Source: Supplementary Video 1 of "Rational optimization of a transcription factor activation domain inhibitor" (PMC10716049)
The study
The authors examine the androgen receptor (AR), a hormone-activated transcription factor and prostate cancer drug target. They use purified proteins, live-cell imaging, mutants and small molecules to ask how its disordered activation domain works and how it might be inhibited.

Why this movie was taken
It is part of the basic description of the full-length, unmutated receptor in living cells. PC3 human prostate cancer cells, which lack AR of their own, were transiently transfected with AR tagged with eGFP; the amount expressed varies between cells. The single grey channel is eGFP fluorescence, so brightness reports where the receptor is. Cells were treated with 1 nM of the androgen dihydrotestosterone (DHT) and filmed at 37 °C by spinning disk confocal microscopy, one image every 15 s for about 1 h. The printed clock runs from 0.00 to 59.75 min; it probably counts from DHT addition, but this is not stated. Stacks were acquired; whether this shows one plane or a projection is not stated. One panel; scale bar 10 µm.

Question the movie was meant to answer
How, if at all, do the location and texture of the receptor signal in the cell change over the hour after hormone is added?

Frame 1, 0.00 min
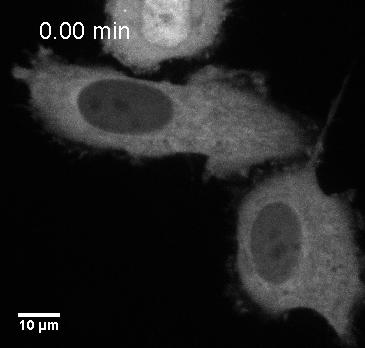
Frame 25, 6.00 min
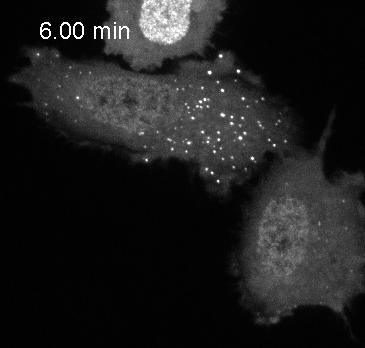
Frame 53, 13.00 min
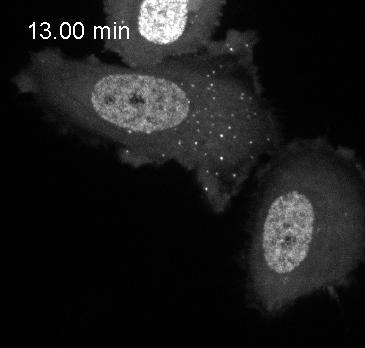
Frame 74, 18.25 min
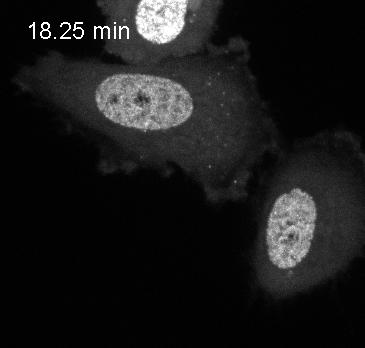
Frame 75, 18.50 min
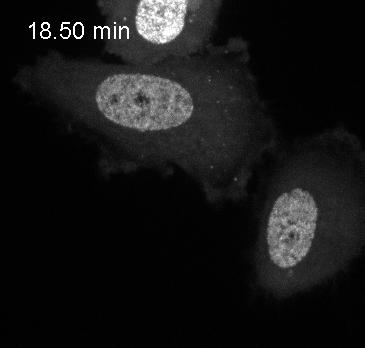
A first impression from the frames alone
Transient cytoplasmic AR foci do not scale with expression between neighbouring cells. Seen: the elongated and lower cells start with broadly similar cytoplasmic brightness, yet one makes dozens of foci and the other only a few faint ones; the brightest cell makes almost none. The foci-rich cell starts with the dimmest nucleus relative to its cytoplasm and reaches nuclear/cytoplasmic equality latest. Inference: foci may reflect a kinetic race, forming when activated receptor is produced faster than it is imported, rather than total AR level. A cell-specific factor such as chaperone capacity, stress state or cell-cycle stage is an alternative. Only three cells are available.

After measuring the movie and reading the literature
Similar neighbouring cells, very different receptor clusters
In one pair of neighbouring cells with matched amounts of androgen receptor and similar speeds of moving it into the nucleus, one briefly formed about seven times more receptor clusters per area of cytoplasm than the other, and the cause is untested.

Hormone makes the androgen receptor enter the nucleus, and on the way some of it briefly gathers into bright cytoplasmic dots. The first reader saw dots in one cell but hardly in its neighbour, and proposed a race: dots form when activated receptor is made faster than it is imported. The tests that would settle this - many cells, slowed import, chaperone measurements - cannot be run on these files. What follows rests on one pair of cells.

The contrast in that pair is real. Cytoplasmic brightness starts equal (80, 80) and stays matched (59, 59 at 5 min). At 5 min the elongated cell has 76 foci in 836 um2 and the lower cell 8 in 620 um2; a persistence filter gives 49 v 2. Foci copied into the images are recovered equally well in both. At equal local brightness the lower cell should have had about 50 foci and had 9. The brightest cell cannot be judged: under 100 um2 of its cytoplasm is usable, where three to six foci would be expected.

The proposed cause is not supported in this pair. Before foci form, the nuclear-to-cytoplasmic ratio climbs 0.102 per min in the foci-rich cell and 0.107 in the other; raw nuclear gain is if anything faster in the foci-rich cell. It reaches equality about half a minute later mainly because it began lower. A low starting nuclear fraction is not needed: a Video 3 cell begins at 0.81 and forms about 100 foci.

Some evidence favours import. That same Video 3 cell imports slowly and has many long-lasting foci, and the import-deficient receptor of Video 2 keeps foci for the hour. With mean rather than median cytoplasm the foci-rich cell's later slope is 9-16% lower. These fit import setting how long foci last, which is already the paper's scheme of 'transient' v 'long-lived' condensates. But the paper's import-deficient cells still vary widely in foci density, so variability survives without import.

What remains, by exclusion, is an unidentified cell-specific threshold or nucleation difference. Chaperones are plausible, because Hsp70 binds the receptor before hormone and keeps its activation domain soluble, but no cause is seen here. Hidden focal-plane effects are unlikely, not excluded.

The same cells are printed in Extended Data Fig. 4b, with no comment found on the difference. Related work relates AR foci to expression after translocation, not to import in single cells. This is a caution and a cheap reanalysis for the authors' stacks, not a discovery.

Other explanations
1. Import race as the cause of E v L: about 12%. For: the slow-importing WT cell of Video 3 and the non-importing dNLS cell both form many foci that last longer. Against: E and L import alike before foci; no clear low-foci halo by E's nucleus on the lobe side (0.069, 0.080, 0.064, 0.055 foci/um2 at 1-5, 5-10, 10-20, 20-40 um), although the small left side has few near the nucleus (0.016). Across cells (n=4, 3 constructs/movies mixed) a race may still contribute; import setting foci LIFETIME fits.
2. Local receptor level crossing a sharp threshold: about 12%. For: E's lobe is brighter at onset (81 v 69, frame 12), and E's density tends to rise with local brightness at frames 15-18. Against: matched-brightness test, 48 expected v 6 seen.
3. Focal plane or thickness hides L's foci: about 10%. For: plane v projection not stated. Against: L is sharp, added spots are recovered, no later wave of foci.
4. Noise, bleaching, saturation or compression: <3%. Same field and exposure; persistent spots; only U's nucleus clips broadly.
5. Foci slow import in E (reverse cause): about 3%. For: mean-cytoplasm slope slightly lower after foci. Against: median slopes alike; foci hold only 7-8.5% of the signal in the E window.

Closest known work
Nearest: PMC10716049 (source, opened): same cells in ED Fig 4b plus the import-or-condense scheme. Left as new: only the measured comparison of two neighbours matched for level and import.
PMC9841400 (opened): AR-mEGFP foci in LNCaP v transfected dose, at 2 h DHT; same dose-v-foci question, but after translocation and without single-cell import kinetics.
PMC2572143 (opened): GFP-AR HeLa, expression varies up to 12-fold; higher expression raises NUCLEAR hyperspeckling without changing translocation; nuclear, 2 h.
PMC6687723 (opened): Hsp70/Hsp40 bind cytosolic AR, leave on DHT, and Hsp70 raises NTD solubility; makes chaperones plausible, no cell-to-cell test found.
PMC11506798, PMC6853983, PMC4776155: seen in search only, not opened.

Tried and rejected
Low-threshold counts (DoG >7) were mostly texture (139 and 92 at frame 1) and were dropped for 0.25 C plus persistence. The first automatic nuclear fit drifted near N/C=1 and was replaced by hand-set anchors with small inner masks, repeated at three sizes. The persistence filter loses moving E foci and with a 4-px rim picks up edge ruffles in L. Brightness dips at frames 75 and 90 coincide with larger frame-to-frame changes and were not used. Absolute brightness was not compared across movies. U was excluded from rates: cropped, already nuclear at frame 1, nucleus clips at 255.

